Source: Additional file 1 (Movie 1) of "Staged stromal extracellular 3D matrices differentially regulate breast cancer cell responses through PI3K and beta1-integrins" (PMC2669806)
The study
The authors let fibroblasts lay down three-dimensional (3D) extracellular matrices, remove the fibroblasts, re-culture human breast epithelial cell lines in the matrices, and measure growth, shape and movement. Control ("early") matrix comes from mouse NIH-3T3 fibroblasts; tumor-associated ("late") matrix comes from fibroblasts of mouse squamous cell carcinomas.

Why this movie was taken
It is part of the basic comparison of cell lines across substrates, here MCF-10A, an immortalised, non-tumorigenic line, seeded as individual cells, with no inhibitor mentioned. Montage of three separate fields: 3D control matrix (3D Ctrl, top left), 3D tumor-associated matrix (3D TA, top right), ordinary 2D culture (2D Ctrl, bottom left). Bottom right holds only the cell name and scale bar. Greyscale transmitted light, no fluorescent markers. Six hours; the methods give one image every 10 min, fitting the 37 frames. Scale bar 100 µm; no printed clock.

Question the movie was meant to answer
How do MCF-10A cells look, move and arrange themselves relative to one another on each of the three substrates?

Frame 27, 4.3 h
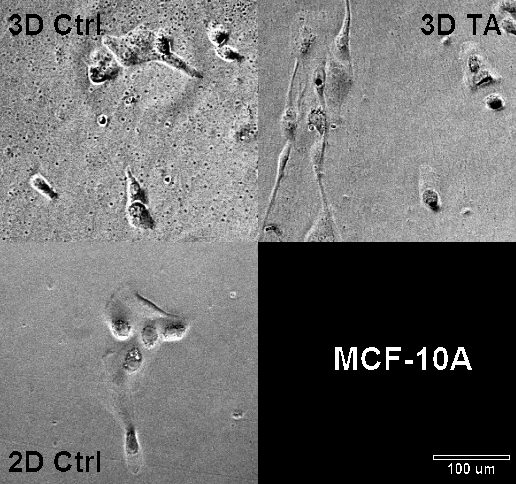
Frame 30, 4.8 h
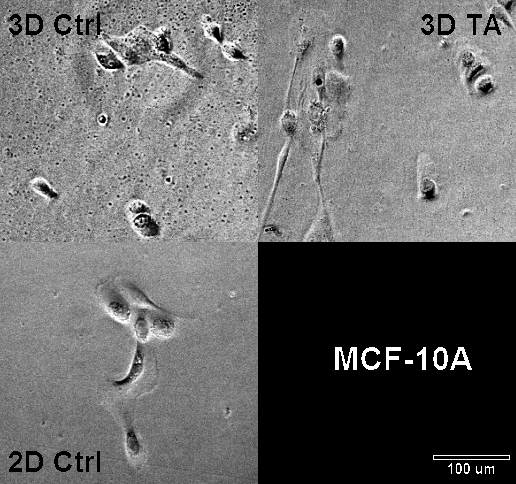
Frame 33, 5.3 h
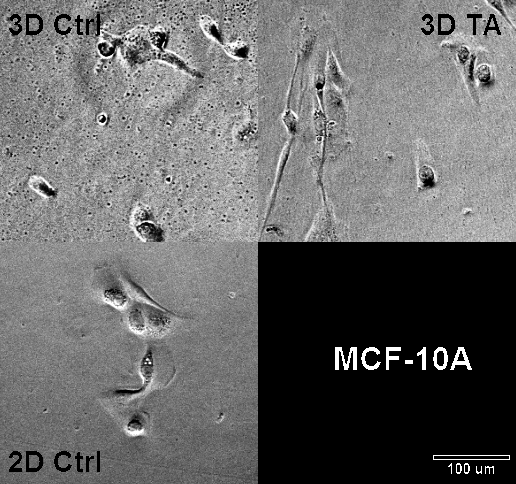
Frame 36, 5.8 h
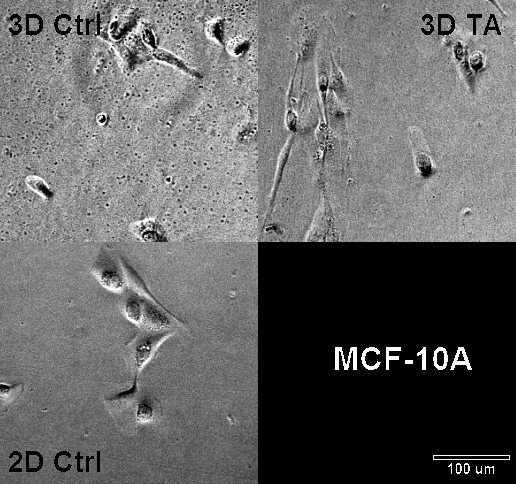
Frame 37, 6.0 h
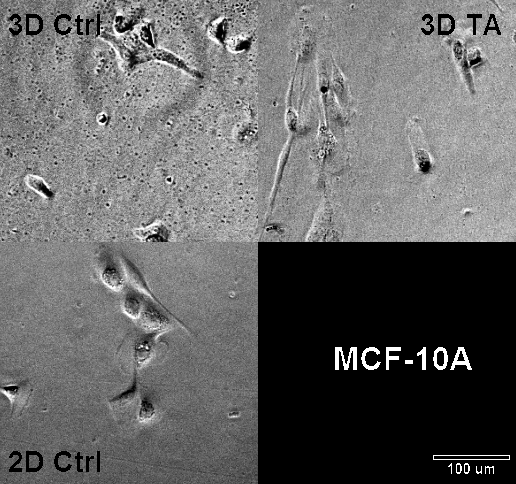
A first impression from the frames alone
One cell contracts, then both of its neighbours change within about 30 minutes. Seen: the pale cell condenses into a dark, taut bar or crescent between frames 29 and 30. The lowest cell, which had crept outward for more than 4 h behind a lamella, then loses that front and reverses (frames 31-33). The middle cell on the other side loses its contact with the upper group by frame 32. Inference: a contraction in the linking cell may pass along cell-cell contacts, repolarising one neighbour and detaching the other, so the string acts as one mechanical unit. Coincidence is possible, because this is a single sequence at 10 min sampling. The notes describe the steps separately, not as an ordered cascade.

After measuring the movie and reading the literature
Outer cell turned back before its neighbour tightened
In one short string of breast epithelial cells on plastic, a cell that had been crawling away loses its front and comes back while the two cells above it change shape, but both neighbours start to change before, or within the same ten minutes as, the tightening that was supposed to trigger them.

The first reader saw an ordered cascade in a string of MCF-10A cells on 2D culture: a pale linking cell contracts, then the cell below turns back and the cell above comes off its group. This is one event in one string. Traction, myosin and junction strength cannot be read from it, and ten-minute sampling leaves fast coupling untested. The ingredients are real; the stated order is not.

The pale cell does become a dark bar: its dark area goes 2, 6, 65, 124 pixels in frames 27-30. The lowest cell does reverse: after moving outward mostly at 14-32 µm/h it slows from frame 27, is moving inward at frame 30 and returns at about 60 µm/h in frames 31-33. The field does not drift.

But the lowest cell's front is lost by frame 29, when the bar is half formed. In a fixed zone ahead of the cell the front ridge stands above three control zones in frames 25-28 and has vanished at 29. The granule-bearing cell also starts early, dropping its left lamella and starting a right one at 28-29. Both supposed responders therefore begin before, or in the same interval as, the supposed cause. The detachment is brief and ambiguous: a halo already lay there, the group was moving away, and contact returns at 35-36.

An earlier episode offers a weak control. At frames 14-17 the granule cell made the same crescent and the pale cell formed a curved band, yet the lowest cell sped up outward. So 1 of 2 episodes was followed by reversal. This counts only a little, because the early band was scarcely darker than at frame 10 and another cell was arriving.

Lamella turnover is frequent here: by eye the granule cell lost or switched a lamella about four times in six hours, and a contact-free cell lost its polar shape at frames 7-8. The best account is ordinary lamella turnover in touching cells. Coupling between granule cell and pale cell is plausible (2 of 2 episodes, one pair) but unproven, and the fast return after the bar remains a point for some coupling.

Neither other movie opened has a matching string. The paper's text and Figure 1 do not show the event. Spontaneous front collapse and reversal are known (PMC7153896, PMC3914813), as is coordinated retraction in colliding cells (PMC4398973). What is left is a single anecdote of low interest.

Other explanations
1. First reader's cascade (pale cell contracts, repolarises one neighbour, detaches the other). For: full bar at 30 precedes the fast return at 31-33; a partial bar is present at 29, so a contraction between 28 and 29 could precede front loss by less than 10 min. Against: granule cell's switch is already visible at 28, lowest cell slower from 27, 1 of 2 episodes followed by reversal, contact loss ambiguous and brief. About 0.10.
2. Reverse coupling (granule cell's rightward lamella switch draws out the pale cell into a bar). For: crescent precedes or accompanies the band in 2 of 2 episodes (frames 13-17, 28-30). Against: one pair of cells, the first band is weak in darkness, and it does not explain the lowest cell. About 0.15; it can coexist with the best explanation.
3. Lowest cell's front fails first and tension release lets the pale cell condense. For: front gone at 29, bar full at 30. Against: the strand is still stretched at 29-30 and no slack is seen. About 0.10.
4. Imaging artefact. Against: stable scratch, bar persists eight frames, other cells unchanged. About 0.03. Darkening alone still does not prove contraction; a thickened or folded edge would look the same.

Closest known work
Nearest: PMC7153896 (passages opened). Single MDA-MB-231 cells on microlanes end their leading edge, round up and spontaneously form a lamellipodium at the other end, average about 100 min. Same: front loss, then reversal. Differs: at a pattern boundary, no neighbours, another line. Left as new: only that one MCF-10A cell did so inside a string while two neighbours also changed shape.
PMC3914813 (passages opened): lamellipodia form and collapse spontaneously; epithelial cycles about 10 min. Same: autonomous collapse expected. Differs: edge model, no whole-cell reversal.
PMC4398973 (passages opened): colliding Drosophila hemocytes build and release lamellar tension, retract synchronously, then repolarise. Same: coordinated retraction in touching cells. Differs: collision, seconds to minutes, in vivo, laser cutting.
PMC6110746 (passages opened): pulling by follower cells promotes forward protrusion of a leader. Differs: monolayer; predicts outward protrusion, not reversal.
PMC11717197 (passages opened): MCF10A monolayers on aligned fibres transmit force over long distances. Same line; differs in being a sheet on collagen.
PMC6863396 (listing only): low rear membrane tension drives rear retraction.

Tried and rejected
Drift and splicing: excluded. Thresholded-texture front detection merged neighbours and missed faint lamellae; it even gave 459 at frame 28 and 466 at 29, opposite to the visible front, so it was replaced by local-contrast crops and a fixed-zone test with controls. Granule-to-group gap lost the granules from about frame 29; discarded. Window dark-pixel counts include other cells earlier in the movie, so components were used to compare episodes; these weakened the earlier episode as a control. 3D TA panel has strings but was not scored for ordered sequences. Lamella-switch counts are by eye, unblinded. Statistical coincidence test: not possible with one event. Untested for lack of data: traction, myosin, E-cadherin, sub-10-min timing, cutting the link.

